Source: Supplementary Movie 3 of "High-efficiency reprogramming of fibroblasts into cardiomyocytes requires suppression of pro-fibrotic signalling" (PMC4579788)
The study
The authors use retroviruses to force mouse embryonic fibroblasts (MEFs, from C57BL/6 embryos at E14.5) to express the heart transcription factors GATA4, Hand2, Mef2C and Tbx5 (GHMT), with or without two muscle microRNAs, miR-1 and miR-133 (together "2m"). They test what affects conversion into working heart-muscle-like cells.

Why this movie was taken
It is part of the comparison of GHMT with and without the microRNAs. It shows a living MEF culture given all six factors (GHMT2m), about 3 weeks into the experiment; the caption mentions no added drug. One panel, greyscale transmitted light (it looks like phase contrast), with no fluorescent marker or label. Filmed on an inverted microscope with a CCD camera at 25 °C. 50 frames; the time between frames, total duration and scale are not given, and no clock or scale bar is visible in the frames supplied. Not every cell need be infected or converted.

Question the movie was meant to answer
Do any cells in this culture contract without being stimulated, and if so, where and in what pattern?

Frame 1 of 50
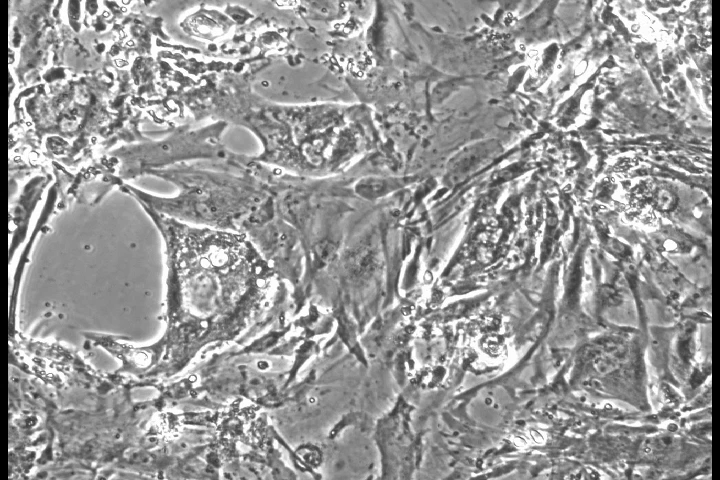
This culture is a mixed sheet of mouse embryonic fibroblasts, some of which may have been pushed toward a heart muscle fate. GATA4, Hand2, Mef2C and Tbx5 together switch on genes for sarcomeres, ion channels and calcium handling, while miR-133 represses Snai1 and other fibroblast genes in related reprogramming work (PMC8247073). A cell can beat unaided in two ways. Its membrane may depolarise spontaneously, so that calcium enters, triggers release from internal stores everywhere at once and the whole cell twitches. Or one spot in the stores may release calcium that sets off its neighbours, giving a wave that travels through the cell (PMC13754233), which would make the contraction travel too. Gap junctions could spread either, and passive neighbours can be tugged through their adhesions. Filming at 25 °C would probably slow any rhythm.

At about three weeks, the cells form a crowded, uneven layer. Thin, spread cells lie among bundled, elongated ones and granular, vesicle-rich ones, which suggests mixed states, though shape alone cannot identify converted cells. Cells border a smooth, apparently cell-free gap, beside which sits a large granular cell with a visible nucleus. Strands along the gap's margin look taut, but ordinary fibroblast tension could explain that. No striations are resolved, and a single frame cannot reveal beating.

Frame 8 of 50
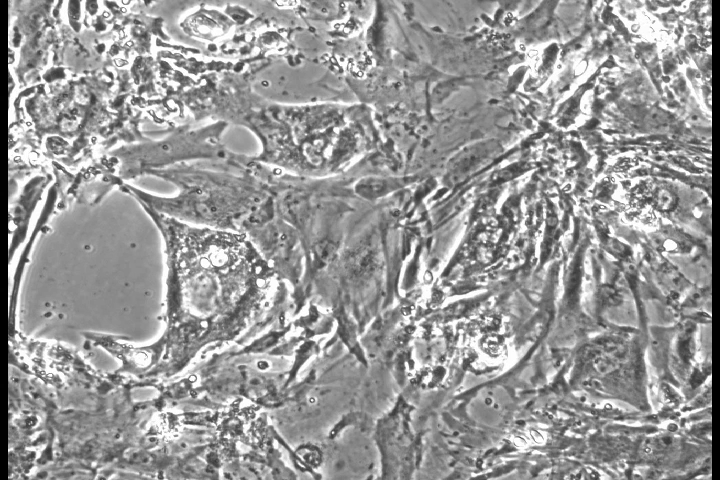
The bundled, granular cluster beyond the thin cells above the gap is contracting without any evident stimulus. Its shortening travels: it starts at the base of the cluster around frames 2–4, and one front climbs through the bundled cells while another moves sideways toward the neighbouring oval granular cell, reaching its near end by about frames 7–8. Granules shift briefly by roughly a hundredth of a cell length, so the pull is easy to miss by eye. A front that moves on over several frames fits a calcium wave feeding myosin locally, more than an action potential that makes a whole cell shorten at once, although phase contrast shows no calcium.

The moving folds at the lower corner of the gap are not a contracting cell. They are out-of-focus rings from something floating above the sheet, which cross the empty gap while the granules beneath stay put. At frame 8 the lower end of the large nucleated cell also moves the gap's rim slightly; its main body stays still. The spindle-shaped cell and central thin sheet are quiet, so the activity belongs to particular cells and not to the whole culture.

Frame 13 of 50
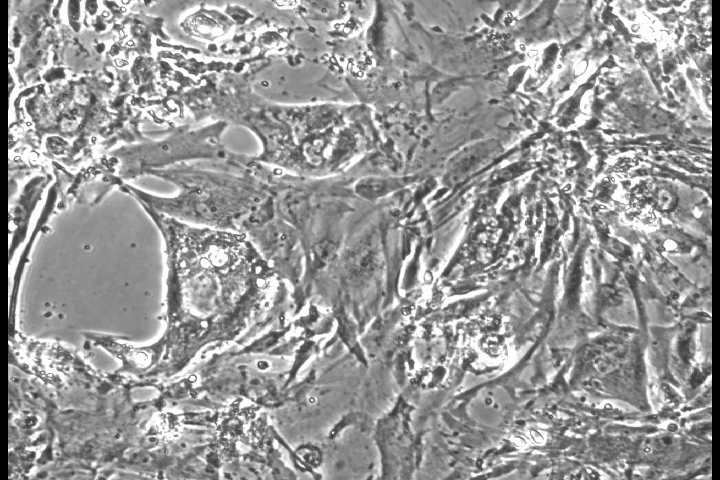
The contraction front now sweeps through the oval granular cell, from the end facing the cluster to past its middle. It forms a narrow band across the cell. As the band nears the entry end, granules there are drawn toward it, and once it has passed they are pulled the other way, so each stretch of cytoplasm shortens in turn while the parts ahead and behind are stretched. That sequence points to force made locally inside this cell, not a tug from the cluster. The likely driver is calcium released from one part of the store triggering the next, with SERCA refilling the store behind the band.

The cluster's front fades at its far side by about frame 12. A second, smaller contraction at its base around frames 11–12 dies out without starting a new band in the oval cell, probably because that cell is still active or refractory.

The rim beside the nucleated cell's lower end springs back by frame 12, while that cell's main body stays still. The long granular bundle beyond the central thin sheet begins to move at its lower end, a separate site.

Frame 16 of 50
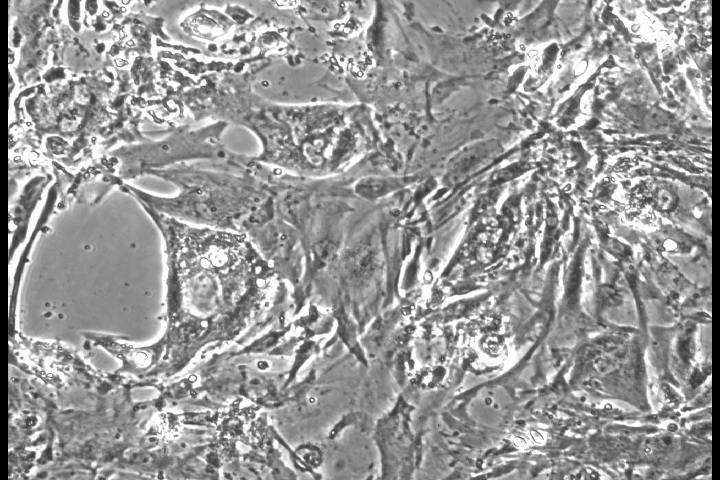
The oval granular cell carries its contraction band into its far third, while the end where the band entered has gone quiet. Contracting and resting parts therefore coexist in one cell, as expected if each region makes its own brief calcium rise and then clears it. The cluster that fed this wave is now almost still, so the band is sustaining itself and is not being pulled along from behind.

A new site starts by frame 16. The large nucleated cell beside the gap, whose main body had been still, abruptly moves in its granular interior, between the nucleus and the flank away from the gap. This comes while the oval cell's front is still at its own far end, with quiet cells between them, so the nucleated cell probably fires by itself and is not driven by that wave. Its lower end had stirred earlier, but whether that set it off is unclear.

In the long granular bundle, movement passes upward from the lower end, weaker but also progressive. The spindle-shaped cell and central thin sheet stay still.

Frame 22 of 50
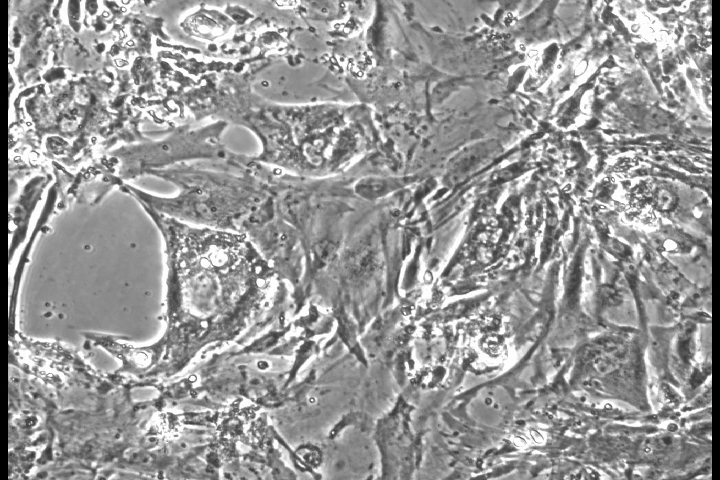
The large nucleated cell beside the gap contracts strongly. Shortening that began in its granular interior spreads outward, reaching the flank away from the gap and the lower edge by about frames 20–21. Granules shift by about a hundredth of the cell's width around frames 17–18, then largely return by frame 22, so this is contraction followed by relaxation and not crawling. The thin strands that run from this cell to the tip of the gap move with it from frame 18, probably tugged passively through their attachments: they move as a whole, without a band passing along them at first.

The oval granular cell finishes its cycle. The band leaves its far end by about frame 19, and the cell then rests, with calcium presumably back in the stores. In the long granular bundle the movement arrives at the upper end at about frames 20–22, some nine frames after it began below.

The cluster is still during most of this interval and begins to stir again at its base at frame 22. Cells at several places are thus active at different moments, which argues against one shared trigger.

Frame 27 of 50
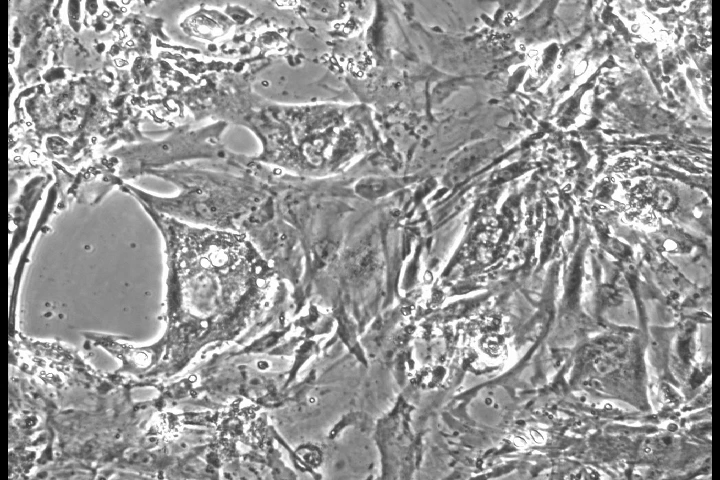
The cluster starts a second contraction, and once more it feeds the oval granular cell. Movement begins at the cluster's base at frames 22–24 and spreads both up into the bundled cells and toward the oval cell, whose near end begins to shorten at about frames 26–27, roughly 19 frames after the first entry. The same start site and route suggest a local pacemaking region, probably where calcium stores refill fastest or leak most, with a conducting path into the oval cell. Whether that path is a gap junction between two cells or one continuous cytoplasm cannot be told from these frames.

The large nucleated cell's main body relaxes and falls quiet by about frame 25. Its contraction is not lost at its border, however. A small band enters the tapering thin process above it and moves along toward the tip of the gap. A patch that travels this way is more than passive pulling, so the process probably has its own calcium release and contractile fibres.

The long granular bundle also begins again at its lower end near frame 26.

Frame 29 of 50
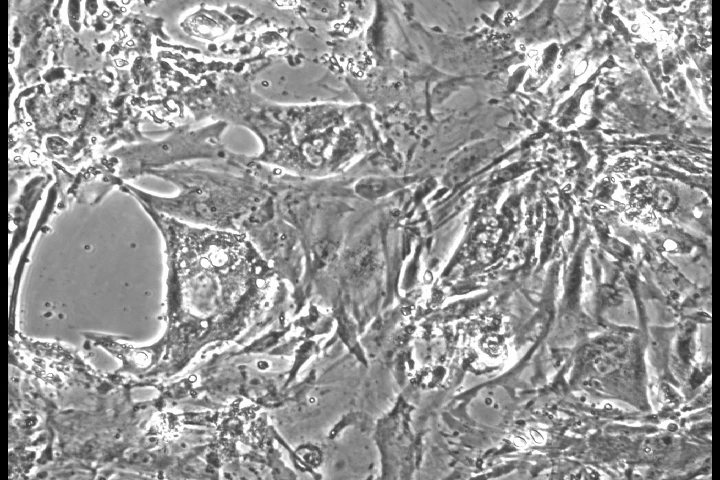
The oval granular cell is in its second contraction, and the band runs the same way as before. It advances through the end facing the cluster, which reaches its strongest movement at about frame 29, some 19 frames after its peak in the first sweep. A repeat at the same place and in the same direction makes this spontaneous, recurring activity and not an isolated event. The cluster behind it is still shortening at frame 28 and then begins to let go.

The band in the thin process above the large nucleated cell nears the tip of the gap and weakens there. The nucleated cell itself is at rest, its granules back close to where they lay before it contracted. In the long granular bundle the second movement continues in the lower part.

The abrupt change at the lower corner of the gap is not a twitch. The out-of-focus rings jump at this frame in step with similar rings at distant places, as floating bodies would if the medium moved, while the cells beneath keep still.

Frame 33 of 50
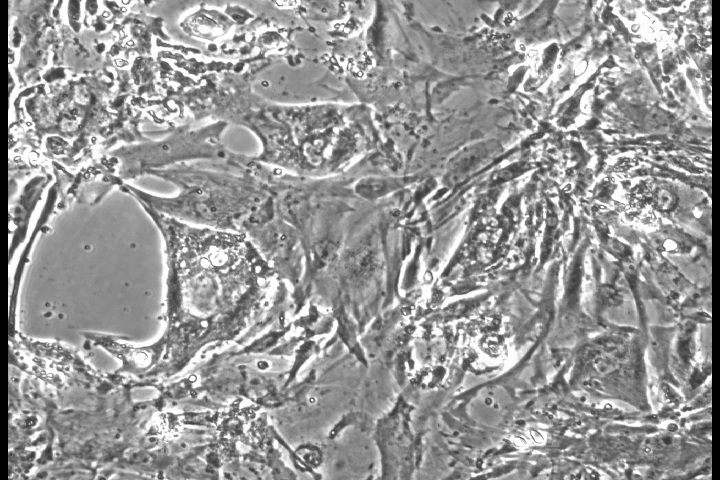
Two cells now contract at once, by separate waves. In the oval granular cell the second band crosses the middle, again shortening one strip at a time, and its advance of about nine to ten hundredths of the cell's length per frame is close to that of the first sweep. The large nucleated cell begins its own second contraction at about frames 30–31, again in the granular interior beside the nucleus, roughly 15 frames after the first. It builds more gradually this time, and the rim at its lower end is pulled again at frame 33.

The nucleated cell repeats sooner than the oval cell does, so they probably have different pacemakers. Their overlap here looks like chance timing and not coupling.

The base of the cluster makes another small contraction at about frames 31–32 that again sends no new band into the oval cell, which is still occupied by the earlier one. A cell that has just fired needs time to refill its stores and for its release channels to recover, so a block of this kind would be expected. The spindle-shaped cell and central thin sheet remain still.

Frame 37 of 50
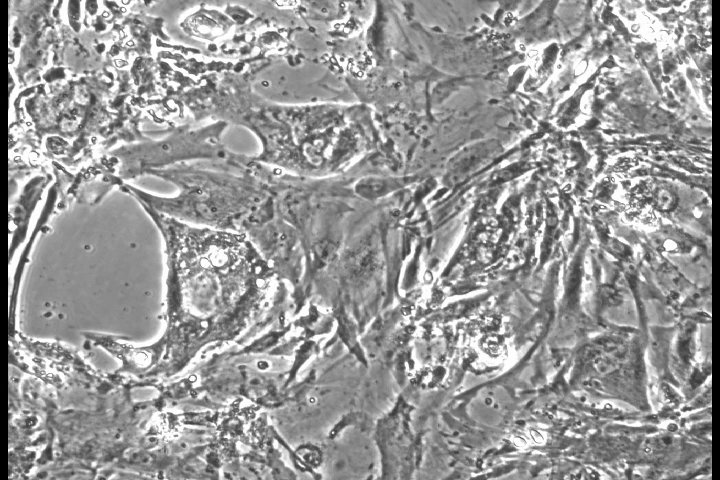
The large nucleated cell's second contraction spreads outward from its interior. The front reaches the flank away from the gap at about frame 35 and the upper and lower edges by frames 36–37, roughly as a ring expanding from one start point. By then the centre is slowing and its granules are moving back, so relaxation follows the front. A single focus that spreads in every direction fits calcium released from the stores near the nucleus and passed from site to site. The rim at the cell's lower end shifts again, which shows that the force reaches the edge of the gap. By frame 37 the thin cell above has just begun to move where the two meet.

In the oval granular cell the second band runs on into the far end, leaving the entry side quiet, as in the first sweep. The cluster contracts again, mainly in its bundled part, so it is active more often than the oval cell. These contractions do not all pass on. The spindle-shaped cell stays still between the active sites, probably unconverted or uncoupled.

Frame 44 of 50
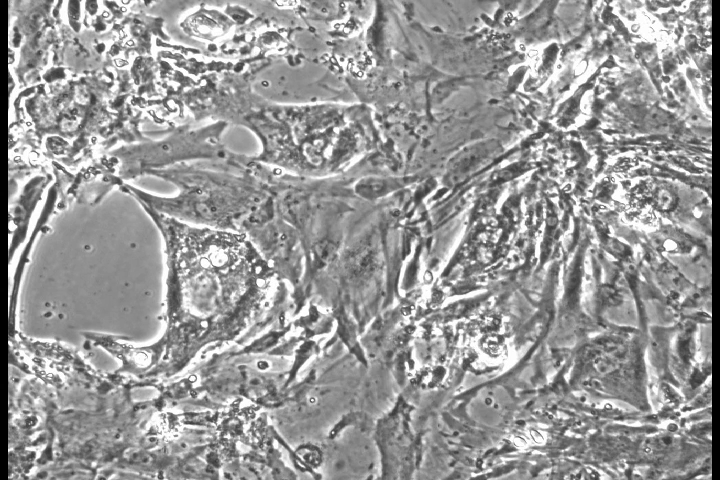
The large nucleated cell hands its contraction on to the thin, spread cell above it. A curved band crosses their border and moves away through the thin cell, strongest near frame 40 and nearly gone by frame 43, and granules there shift and then return. The earlier wave left along the tapering process toward the tip of the gap, but this one takes the broad body, so the exit route can vary. Probably calcium, or a messenger that releases it, passes through gap junctions; a mechanical pull that triggers the neighbour is also possible. The nucleated cell itself relaxes and is quiet by about frames 40–44.

The oval granular cell completes its second sweep at about frame 39 and rests. The cluster's base contracts again at frames 40–43, and by frames 43–44 a third, at first weak, movement appears at the oval cell's near end. That comes about 16 frames after the second entry, sooner than before, so the rhythm is not strictly regular.

The upper part of the long granular bundle also moves before settling. The central thin sheet and spindle-shaped cell stay still.

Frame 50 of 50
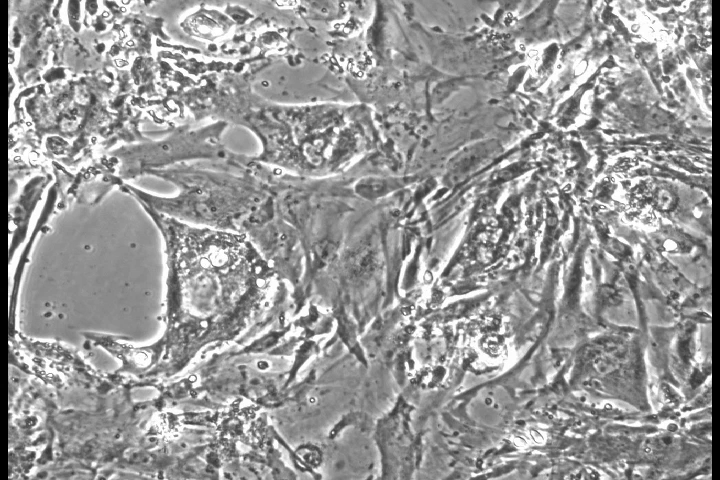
The culture ends with cells still contracting. The oval granular cell runs a third band from the end facing the cluster to about its middle, in the same direction but more slowly than the first two. The large nucleated cell contracts for the third time, starting at about frame 45 in the same granular interior, and its lower end pulls the gap's rim again by frame 50. The cluster is active up to about frame 48.

The nucleated cell has now started at about frames 16, 30–31 and 45, roughly every 15 frames. The oval cell's middle peaked near frames 13, 32 and 47, intervals of about 19 and 15. The gap between one cell's start and the other's has changed from cycle to cycle, so they probably follow separate local pacemakers and not one synchronised rhythm.

This is recurrent, spontaneous contraction at several sites. Its moving bands suggest that these cells have working calcium stores and contractile fibres, but not yet the fast electrical triggering that makes a mature heart cell shorten as one. The spindle-shaped cell and central thin sheet never visibly contract, which fits a mixed culture.

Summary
Several groups of cells in this GHMT2m culture contract repeatedly without any evident stimulus, and the contraction travels. The bundled, granular cluster above the gap starts waves at its base; some pass into the neighbouring oval granular cell, where a narrow band of shortening sweeps from near end to far end at about frames 7–19 and 26–39, with a third sweep under way from about frame 43. The large nucleated cell beside the gap contracts at about frames 16–23, 30–39 and from 45, spreading outward from its granular interior. Its first contraction continues along a thin process to the tip of the gap and its second into the thin cell above. A long granular bundle beyond the central sheet shows a weaker movement travelling up it twice. Granules move by only about a hundredth of a cell length and then return. The spindle-shaped cell and central thin sheet stay still. The moving folds at the lower corner of the gap come from out-of-focus material floating above the sheet, not from a contracting cell.

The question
Yes. Cells contract spontaneously at several sites: the cluster with the oval cell, the nucleated cell with its thin neighbours, and probably the long bundle. The pattern is of local travelling waves, not a synchronous beat of the sheet. The nucleated cell repeats about every 15 frames and the oval cell at about 19 and then 15. Their relative timing shifts from cycle to cycle, so there is probably no single pacemaker. Spread to neighbours occurs but is selective: some contractions at the cluster's base do not enter the oval cell. Without a frame interval or scale, rates and speeds cannot be given in real units. The movie has no unreprogrammed control, no calcium signal and no sarcomere marker, so a muscle identity is inferred from repeated, recovering contractions. Nor does it alone show what the microRNAs add.

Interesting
First, contraction moves as a band, so parts of one cell shorten while others rest. In heart cells, calcium released at one store site can trigger the next and travel as a wave (PMC13754233); slow conduction of an electrical signal is less likely within one cell but not excluded. I am confident of the bands and moderately confident of the cause. Fast calcium and voltage imaging together, with ryanodine or thapsigargin to disable the stores, would separate these. The same culture type at day 11 and GHMT cells at one month also show contraction moving through the cell, so it is not unique to this field.

Second, waves cross some borders and not others. Cluster contractions at about frames 11 and 32 stop at the oval cell, which is still carrying an earlier band both times. Refractory stores would explain that. Connexin 43 staining, dye transfer and a gap-junction blocker would test whether the crossings use junctions, and whether cluster and oval cell are really separate cells.

Third, active and silent cells lie side by side. In related GHMT work, most transduced fibroblasts that switch on cardiac proteins still fail to develop contractile function (PMC6800441), so silence does not mean no conversion. Staining this same field for α-actinin and for each factor would show whether the silent cells lack factors, sarcomeres or calcium release.

